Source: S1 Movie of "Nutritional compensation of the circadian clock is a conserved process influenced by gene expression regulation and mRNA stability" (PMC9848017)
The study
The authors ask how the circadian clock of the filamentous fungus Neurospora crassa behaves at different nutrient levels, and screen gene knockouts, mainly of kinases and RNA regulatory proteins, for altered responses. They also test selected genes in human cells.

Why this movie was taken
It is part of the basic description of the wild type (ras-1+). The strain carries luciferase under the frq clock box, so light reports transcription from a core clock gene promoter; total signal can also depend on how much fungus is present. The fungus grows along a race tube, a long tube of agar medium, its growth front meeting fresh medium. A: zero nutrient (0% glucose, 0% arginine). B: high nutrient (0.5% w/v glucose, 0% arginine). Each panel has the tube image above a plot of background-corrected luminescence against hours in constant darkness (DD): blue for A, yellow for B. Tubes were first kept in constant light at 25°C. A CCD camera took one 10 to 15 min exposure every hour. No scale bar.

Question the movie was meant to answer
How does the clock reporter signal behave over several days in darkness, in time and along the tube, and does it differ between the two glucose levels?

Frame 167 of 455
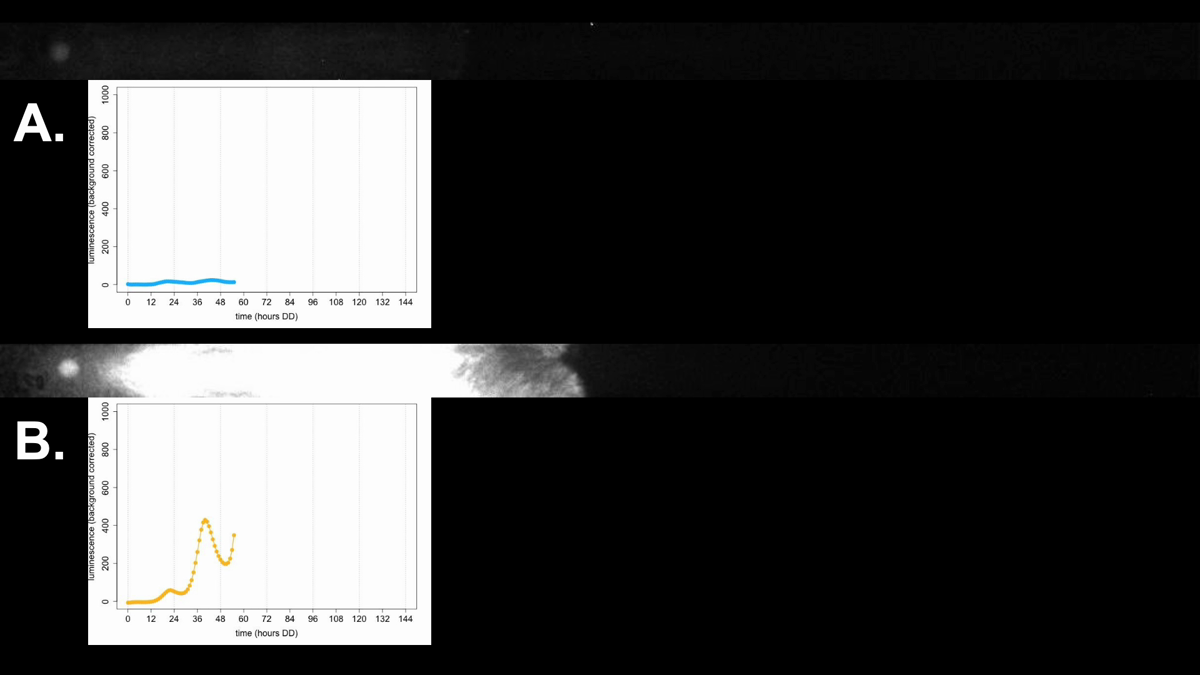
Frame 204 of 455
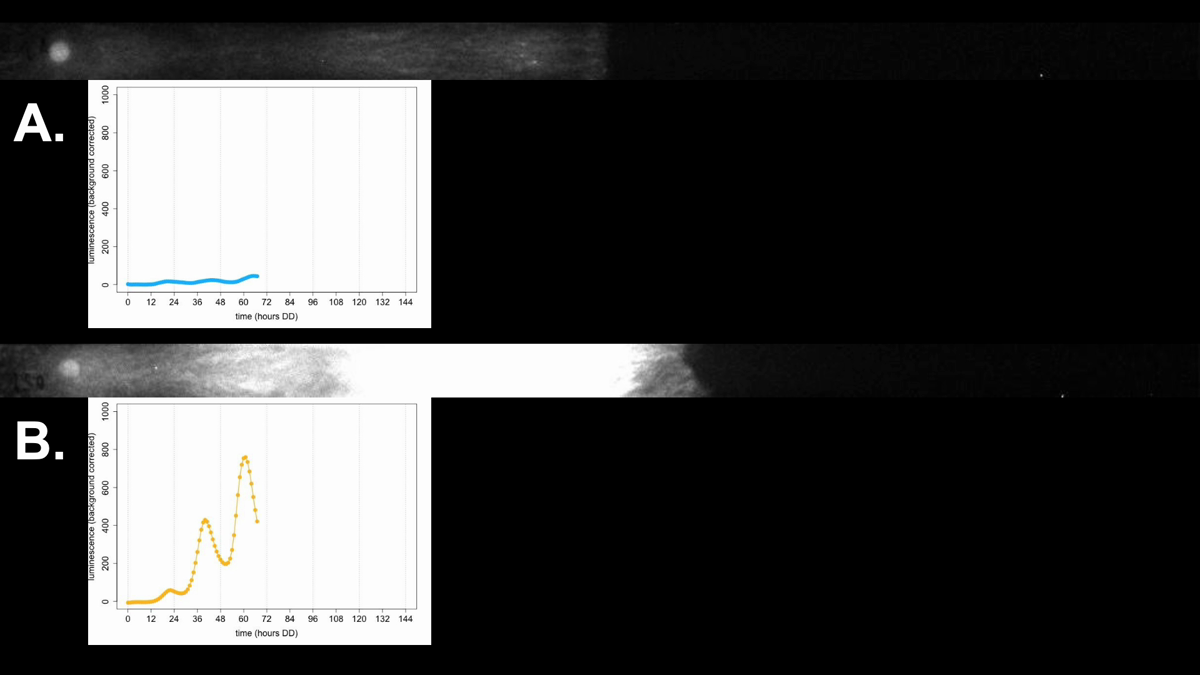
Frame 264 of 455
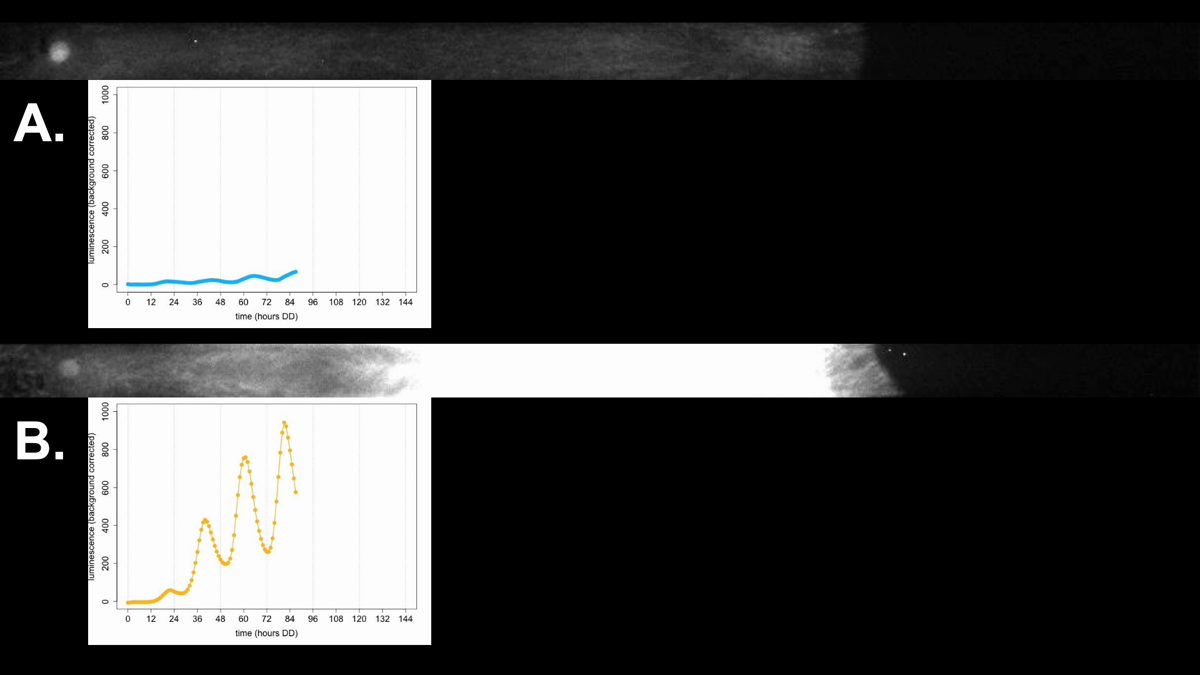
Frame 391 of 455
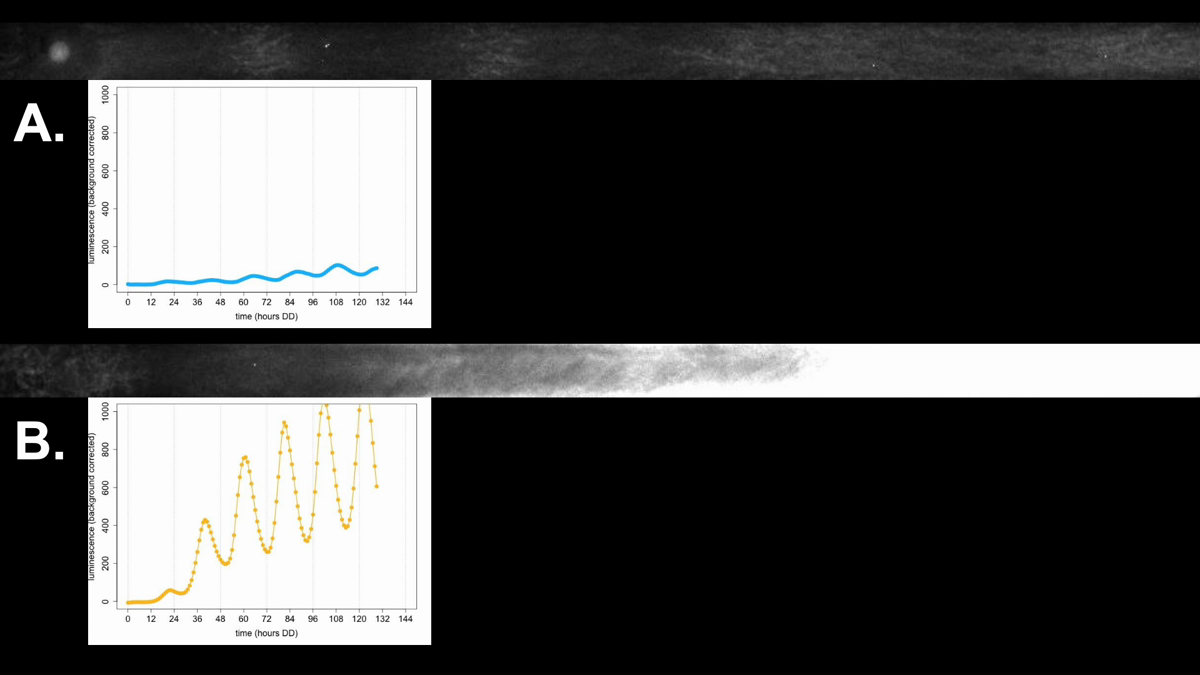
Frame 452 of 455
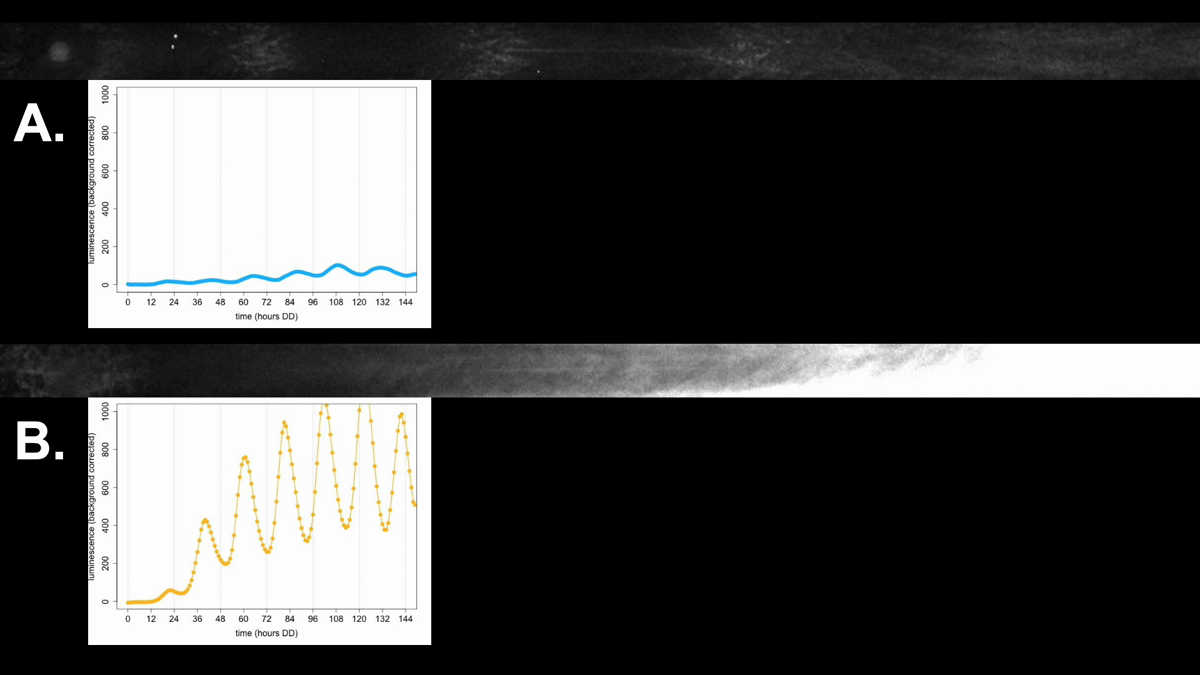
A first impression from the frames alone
Starved colony is a standing phase mosaic, with patches ahead of the mycelium between them. Frames and notes: two patches peak near 127 h, neighbouring stretches at 134 h or later, and the outer patches are already brightening again by frame 452. Fed sites that are dim enough to time share their troughs within an hour or two. Inference: sparse starved hyphae may exchange too little cytoplasm or too few nuclei to keep phase, or each region may inherit its phase from when the tips laid it down. Local synchrony would then depend on nutrition even though each loop still cycles. Faster substrate or luciferase turnover in dense patches is an alternative.

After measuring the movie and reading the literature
Starved fungus: patches keep different daily time
In one glucose-starved tube of Neurospora, patches of mycelium reached by the growing edge about once per daily cycle went on brightening and dimming roughly two to seven hours ahead of the mycelium between them, and a shallower version of the same wave was present in the one glucose-fed tube.

What cannot be tested comes first. There is one starved and one fed wild-type tube, the images are display-scaled, the reporter has no reference signal, and nobody cut or fed the mycelium. Cause is therefore inferred.

What is seen is firm. Behind the growing edge of the starved tube the glow cycles everywhere, but not in step. Going outward, the trough near 122 h falls at 123.0, 124.9, 122.1, 125.7, 120.7, 124.6 and 117.2 h, alternating early patches with later tissue. All four well-timed patches lead, and a fifth leads on its inner side. The two halves of the tube agree to 0.4 h. The reader's 127 and 134 h are right for raw peaks, though fitted contrasts are nearer 2-6.5 h. The edge reached the five patches 19-23 h apart, so this is a repeating wave, one per daily cycle, rather than a random mosaic. It lasts two to three cycles; some offsets grow and others shrink.

Stray light from the bright fed tube was measured locally. Removing three times that amount lowers the inner spread from 5.0 to 3.4 h but leaves every tested patch early.

The fed tube has the same wave, shallower, with three early zones of three. In matched columns the spread is 3.2-3.6 h starved against 1.7-1.9 h fed in the oldest part, and 5.0-6.7 against 1.7-2.4 h over a longer stretch. Measured scatter does not explain the gap, but density, growth and tube-to-tube variation might. Synchrony depending on nutrition is a suggestion only.

One further tube of three, Δcpsf6 without glucose, shows a similar wave with two clear and two weak steps. Both Δset-2 tubes are untestable.

Wild type forms spore bands without glucose, and the patches are brighter, so they may be those bands. Grainy texture marks only three of five. Tissue laid down at banding time may settle at an earlier clock phase. Alternatively, such tissue handles the reporter differently; simple luciferase turnover predicts stronger relative oscillation in early patches, and they show weaker, but a steady glow could hide this.

The paper averages light over regions and reports period; no figure viewed maps phase. The nearest paper opened reports tip-to-base phase differences in hyphae. What remains new is the once-per-cycle wave. A 1979 study on phase in aging cultures could not be opened, so novelty is provisional.

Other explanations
1. Reporter or tissue readout (about 35%): luciferase turnover, substrate, oxygen or spore biomass differ in patches. For: phase follows brightness; unmodified luciferase is stable in Neurospora (PMC3877077). Against simple turnover: early patches have lower, not higher, relative amplitude (rho +0.47 of lateness with relative amplitude; 0.14 vs 0.22 at 270/370 px), and first-order decay can shift phase at most 5.6 h, against 7.4 h at the largest step. A constant glow from patches could mask amplitude, and some of the amplitude loss sits at phase boundaries; not excluded.

2. Regional period differences (about 10%). For: fitted period rises from about 21 to 24 h outward, and 730/650 px grows. Against: a smooth trend gives no repeating wave, and most offsets do not grow.

3. Light spill from tube B as whole cause (under 5%): pattern survives 3x the measured local excess, though reduced. Envelope of growth: peaks and troughs move together.

4. Fed-starved contrast due to optics, density or growth rather than coupling (about 50%). Against optics: subtracting 1x or 2x the scatter profile measured ahead of B's bright zone raises B's range only to 2.2-2.7 or 2.3-3.0 h at the first two troughs. For blending: averaging A half-and-half with its own tube mean would give B-like ranges (2.3-3.1 h), so cytoplasmic or optical mixing within dense tissue both fit. Sampling: one tube each.

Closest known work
Nearest opened: PMC11189396 (passages), a clock reporter along single hyphae in microchannels. Same: 'consistent phase differences between apical, subapical, and basal parts of the hyphae needing explanation', and a growth-wave model of banding. Left as new: a phase wave repeating once per cycle of front advance and tied to particular tissue, in a race tube. Different reporter (ccg-2) and renewed medium.

PMC3877077 (passages): stable luciferase blurs timing; supports the reporter rival, no spatial data seen.

PMC9831608 (passages): starved liquid cultures keep normal frq phase and period; no spatial data seen.

PMC11326708 (passages): band-period software; no phase behind the front seen.

Not opened: a 1979 study of spatial distribution of clock phase in aging Neurospora cultures (recalled, not verified) and Gooch 2008 luciferase race tubes (cited in PMC11189396). Searches and two guessed ids failed. Either could contain this.

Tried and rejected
Glare from tube B as whole cause: first far-field, then measured locally and subtracted up to 3x; it reduces the inner range from 5.0 to 3.4 h, so it is not negligible, but does not make the pattern. Scatter hiding a large fed spread: not supported for the measured profile. Simple luciferase turnover: disfavoured. Smooth period gradient: no repeating wave. Δset-2 as control: untestable. My earlier wording 'sawtooth', 'abrupt', 'no decay', Δcpsf6 steps up to 5.5 h and a 5-7 vs 2 h nutrition contrast were too strong and are narrowed. Windowed offsets before about 90 h in young tissue are dominated by the arriving front and not used.

